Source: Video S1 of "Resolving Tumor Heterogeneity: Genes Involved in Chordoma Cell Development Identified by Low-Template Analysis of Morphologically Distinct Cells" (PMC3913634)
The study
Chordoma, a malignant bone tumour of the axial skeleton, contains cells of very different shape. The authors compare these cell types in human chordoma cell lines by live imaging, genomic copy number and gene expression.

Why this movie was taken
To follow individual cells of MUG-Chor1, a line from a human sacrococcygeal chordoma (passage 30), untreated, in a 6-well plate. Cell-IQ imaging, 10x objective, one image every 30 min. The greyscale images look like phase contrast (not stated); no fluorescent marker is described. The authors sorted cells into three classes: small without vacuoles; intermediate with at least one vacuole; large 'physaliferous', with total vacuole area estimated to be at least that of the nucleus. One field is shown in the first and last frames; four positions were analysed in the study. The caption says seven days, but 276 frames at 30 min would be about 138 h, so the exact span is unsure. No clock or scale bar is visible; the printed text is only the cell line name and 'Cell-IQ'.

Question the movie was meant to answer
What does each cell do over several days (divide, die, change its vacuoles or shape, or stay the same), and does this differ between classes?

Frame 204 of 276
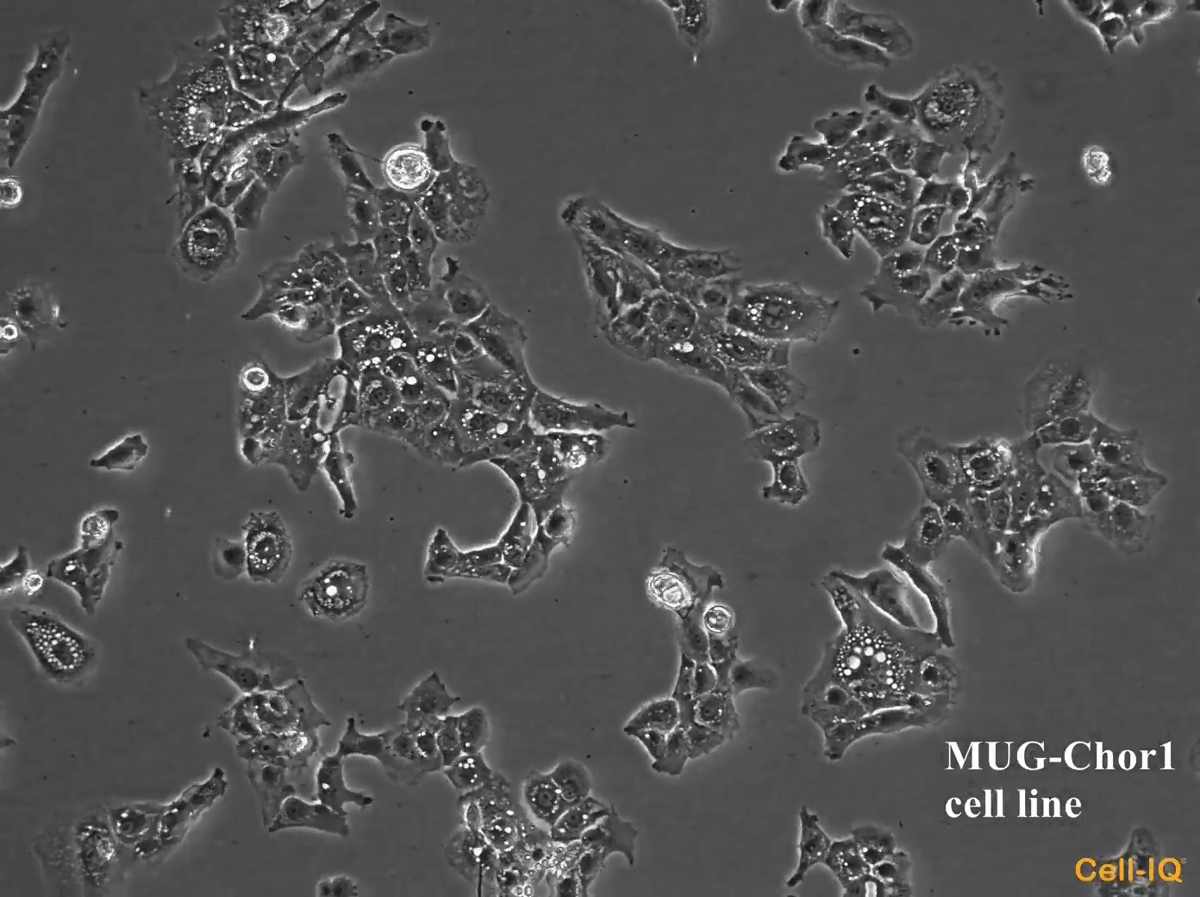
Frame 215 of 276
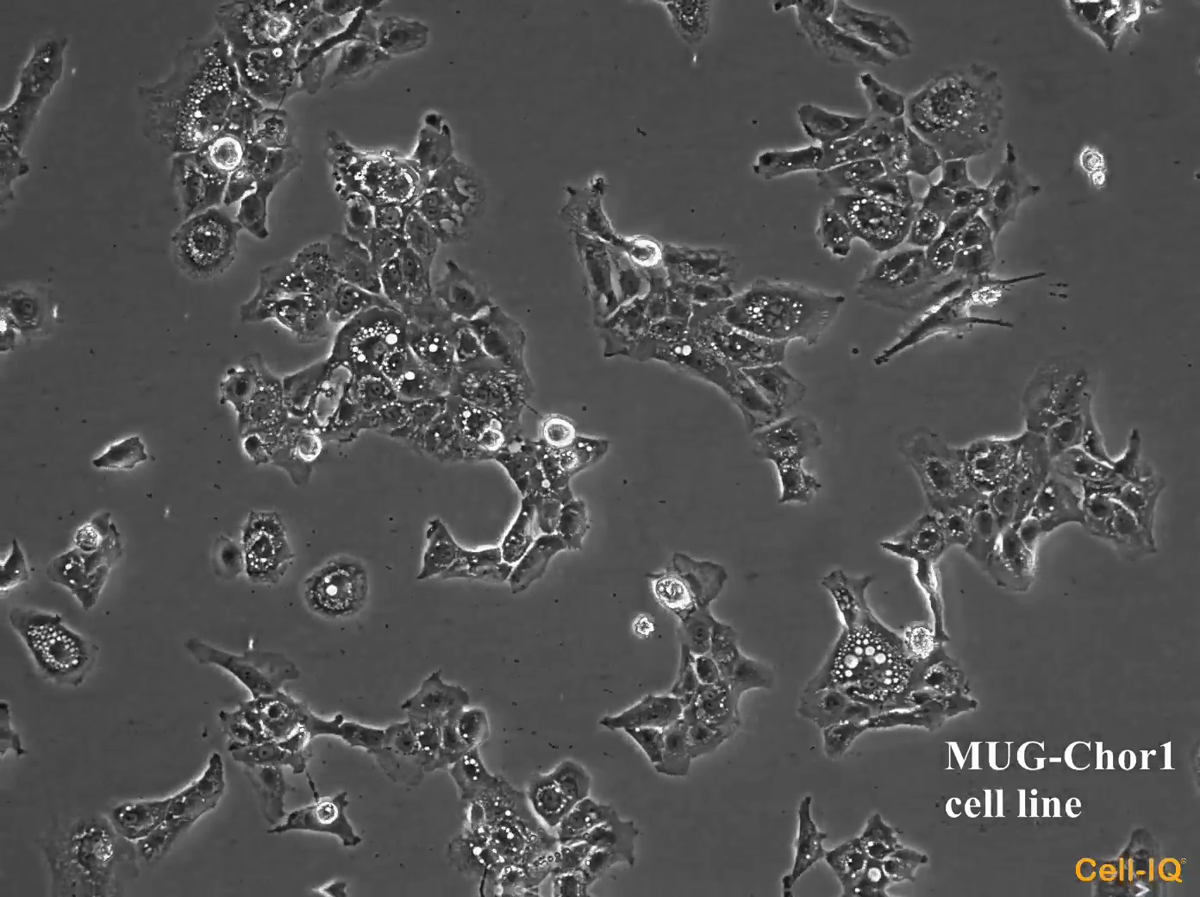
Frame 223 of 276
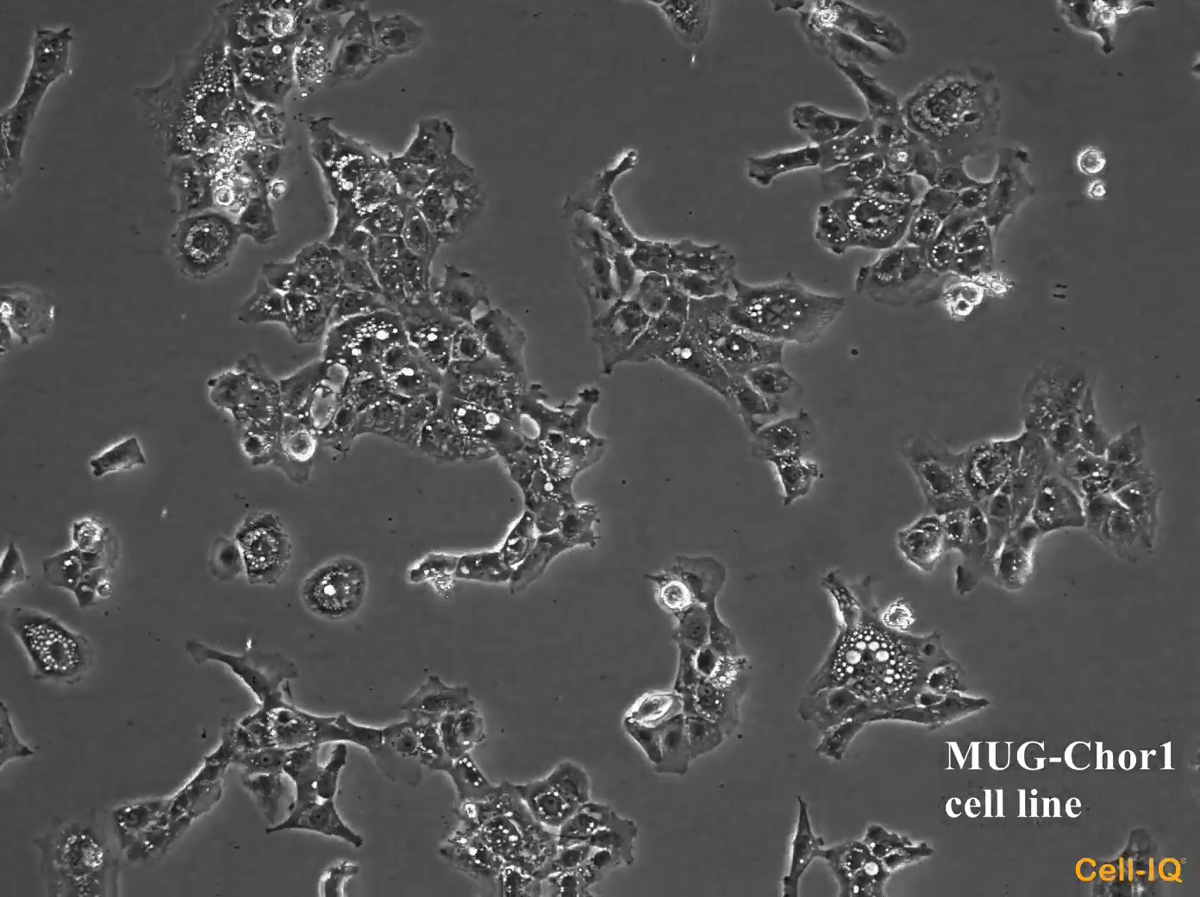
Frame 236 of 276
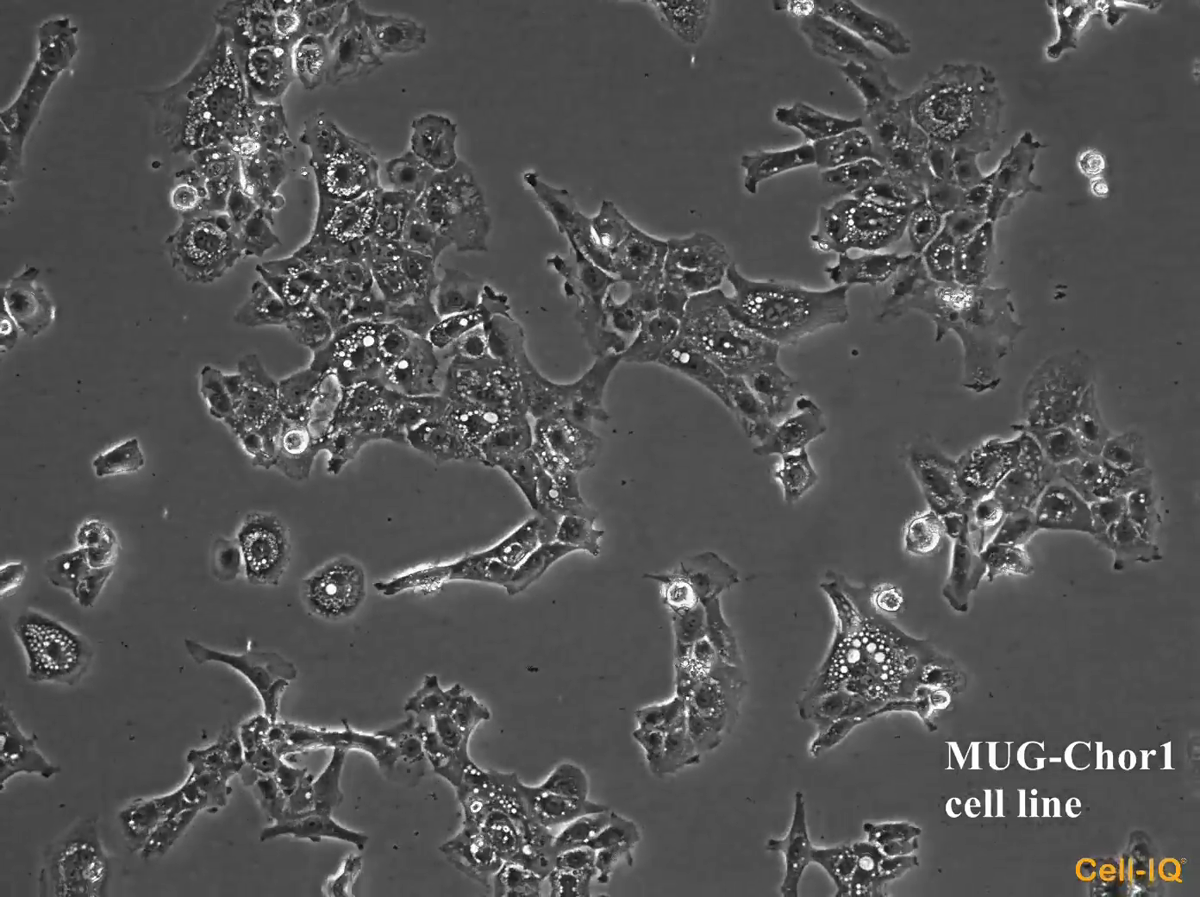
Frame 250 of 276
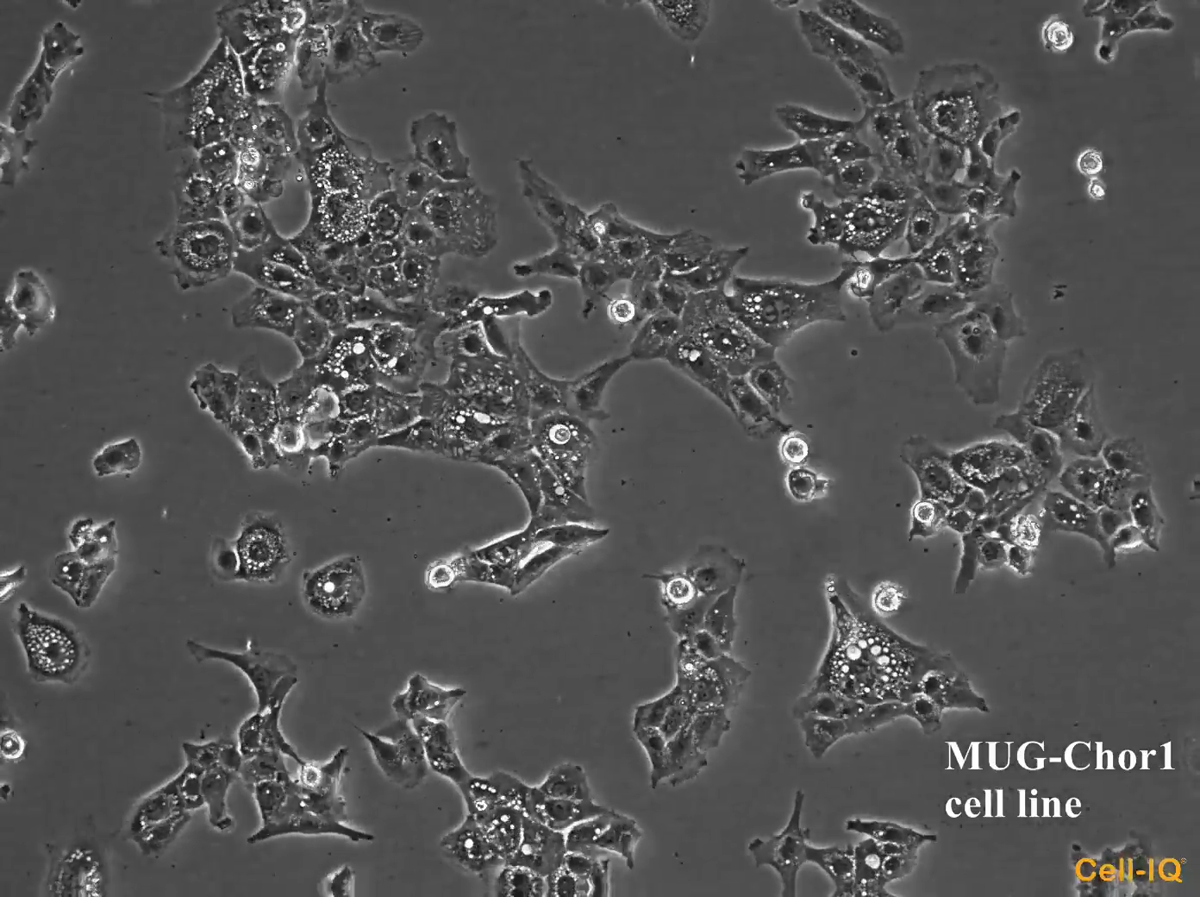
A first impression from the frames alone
A physaliferous cell divides into two vacuole-ringed halves with a border, then the border disappears. Seen: the packed cell rounds (about 200-205), lobes irregularly before becoming two-lobed (about 207-213), respreads with two nuclear regions, shows a border between two vacuole rings (about 230-244), and ends as one inclusion mass around two nuclear regions. Inference: furrow regression or failed abscission many hours after mitosis, leaving a binucleate physaliferous cell; packed vacuoles might obstruct the midzone or delay abscission. If repeated, this would link vacuole load to polyploidy and large size. The irregular lobing beforehand could also reflect a multipolar spindle. Alternative: two complete daughters overlapping.

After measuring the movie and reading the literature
A vacuole-filled tumour cell divides, then merges back
In one cell of an untreated human chordoma line, a heavily vacuolated cell divided into two vacuole-ringed halves with a visible border between them, and about 20 hours later the border vanished and the halves appeared to become one large cell.

What could not be tested comes first. There is no membrane, midbody or DNA label and no second movie, so whether one cytoplasm with two nuclei formed, and why, is inference. The event is one cell, one of two physaliferous divisions that could be followed.

Physaliferous cells are the large, vacuole-packed cells of chordoma. I followed the densest one in the upper-left island through its division. It rounded at frames 199-207, furrowed irregularly at 208-209 and respread with two adjoining vacuole rings. At first no border could be resolved between them. From about frame 229 a bright line with dark flanks separated the rings, and by 241-248 it reached the free edge of the island, where the outline was notched. Between 248 and 251 line and notch vanished, roughly 20-21 hours after the furrow. The dark nuclear regions closed from 46-53 pixels apart to 17-18, and one vacuole ring came to surround both, with a row of granules between them. At the very end two regions could no longer be told apart. No repeated frames or brightness jumps were found.

Late failure of cytokinesis, or re-fusion of still-tethered sisters, is the best account, at about 75%. The main rival is two complete cells overlapping. Phase contrast hides borders: the sisters of the frame-129 division showed none for many hours and then proved separate, and two unfused neighbours abutted for some 40 hours. In those controls each nucleus kept its own ring. Here the rings became one while granule counts (89, 92, 94 at frames 248, 256, 264) and area did not fall. Against my reading, an automatic ridge measure did not register the border loss, because vacuole rows swamp it, and the nuclear regions were already about 39 pixels apart at frame 228.

That vacuoles block the midzone is untested; the one other physaliferous division completed, which shows neither a link nor its absence.

The paper does not report this event. Figures 4 and 5, built from this experiment, score divisions only, tracking stopped at each cell's first change, and superimposed dividing cells were left out. A cell that divides and re-merges could therefore be scored as dividing; how often is unknown.

The phenomenon is known. Myxofibrosarcoma lines form multinucleate cells by reversed cytokinesis (the nearest paper opened), Hodgkin cells by re-fusion of tethered sisters, and vacuole clusters in the furrow can block cytokinesis in infected cells. I found no chordoma example. What is new is one chordoma cell with a border lost about 20 hours after the furrow.

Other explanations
1) Two complete daughters lying over each other (about 15%). For: sisters of the frame-129 division showed no clear border at 136-160 yet were separate by 172-176; two abutting vacuole rings at upper right stayed distinct for some 40 h with little visible border. Against: in both controls each nucleus kept its own ring; here one ring surrounds both nuclear regions, the edge notch disappears, and granules and area do not fall. A membrane label is needed to exclude it.
2) Furrow regressed at 209-211 and the later line was a cleft or fold in a cell already binucleate (about 8%). For: re-rounding at 210, no border at 213-228. Against: the line reaches the free edge with a notch. Still cytokinesis failure, at an earlier time.
3) Fusion of fully separated sisters: not separable from late failure here; included in the leading account.
4) Multipolar mitosis or another event (about 2%). Several lobes at 208, but only two vacuole-ringed halves follow. The dark cell appearing to the right at about 220 could be a daughter of a small cell that divided at 190-191; not tracked conclusively.
5) Mother already binucleate: unresolved (pale second area at 165-198); does not explain border loss.
6) Splice or brightness artefact: not found.

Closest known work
Nearest opened: PMC2669054 (passages read). Live video of two myxofibrosarcoma lines; most multinucleated cells arose when constriction stopped and reversed during cytokinesis, sometimes at the end of constriction. Same: spontaneous failed division in a sarcoma line. Left as new: one chordoma physaliferous cell, with a border still visible about 20 h after the furrow and then lost.
PMC3870723 (Rengstl 2013; could not be opened), as described in PMC5432067 (passages read): giant Reed-Sternberg cells arise by incomplete cytokinesis and re-fusion of tethered sister cells. The closest mechanism; a different tumour.
PMC4936369 (passages read): clustered bacterial vacuoles in the furrow cause collapse and binucleation; cites beads, phagocytosed cells and fibres doing the same. Precedent for physical obstruction; infection-induced.
PMC12217976, PMC5192180 (abstract openings only): abandoned cytokinesis or binucleate outcome after abscission-checkpoint problems.
PMC9957731 (passages read): polyploid giant cancer cells by several routes, including karyokinesis without cytokinesis.
No chordoma paper reporting this was found in open titles and abstracts.

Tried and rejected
Automatic segmentation of the vacuole field leaked into phase halos and was replaced by eye-drawn ellipses. Ridge strength failed to register the border loss. The upper-right abutting rings were examined as a second merger: one of the pair rounded up separately at about 160, so not a repeat. The vacuolated rounded cell near the upper-left edge at 209-221 breaks into vacuolated debris and looks like death, so it was not counted as a division. The large cell at lower right showed no division in the frames sampled. No failure rate was computed: two evaluable divisions are too few, and small-cell divisions were not scored for failure.

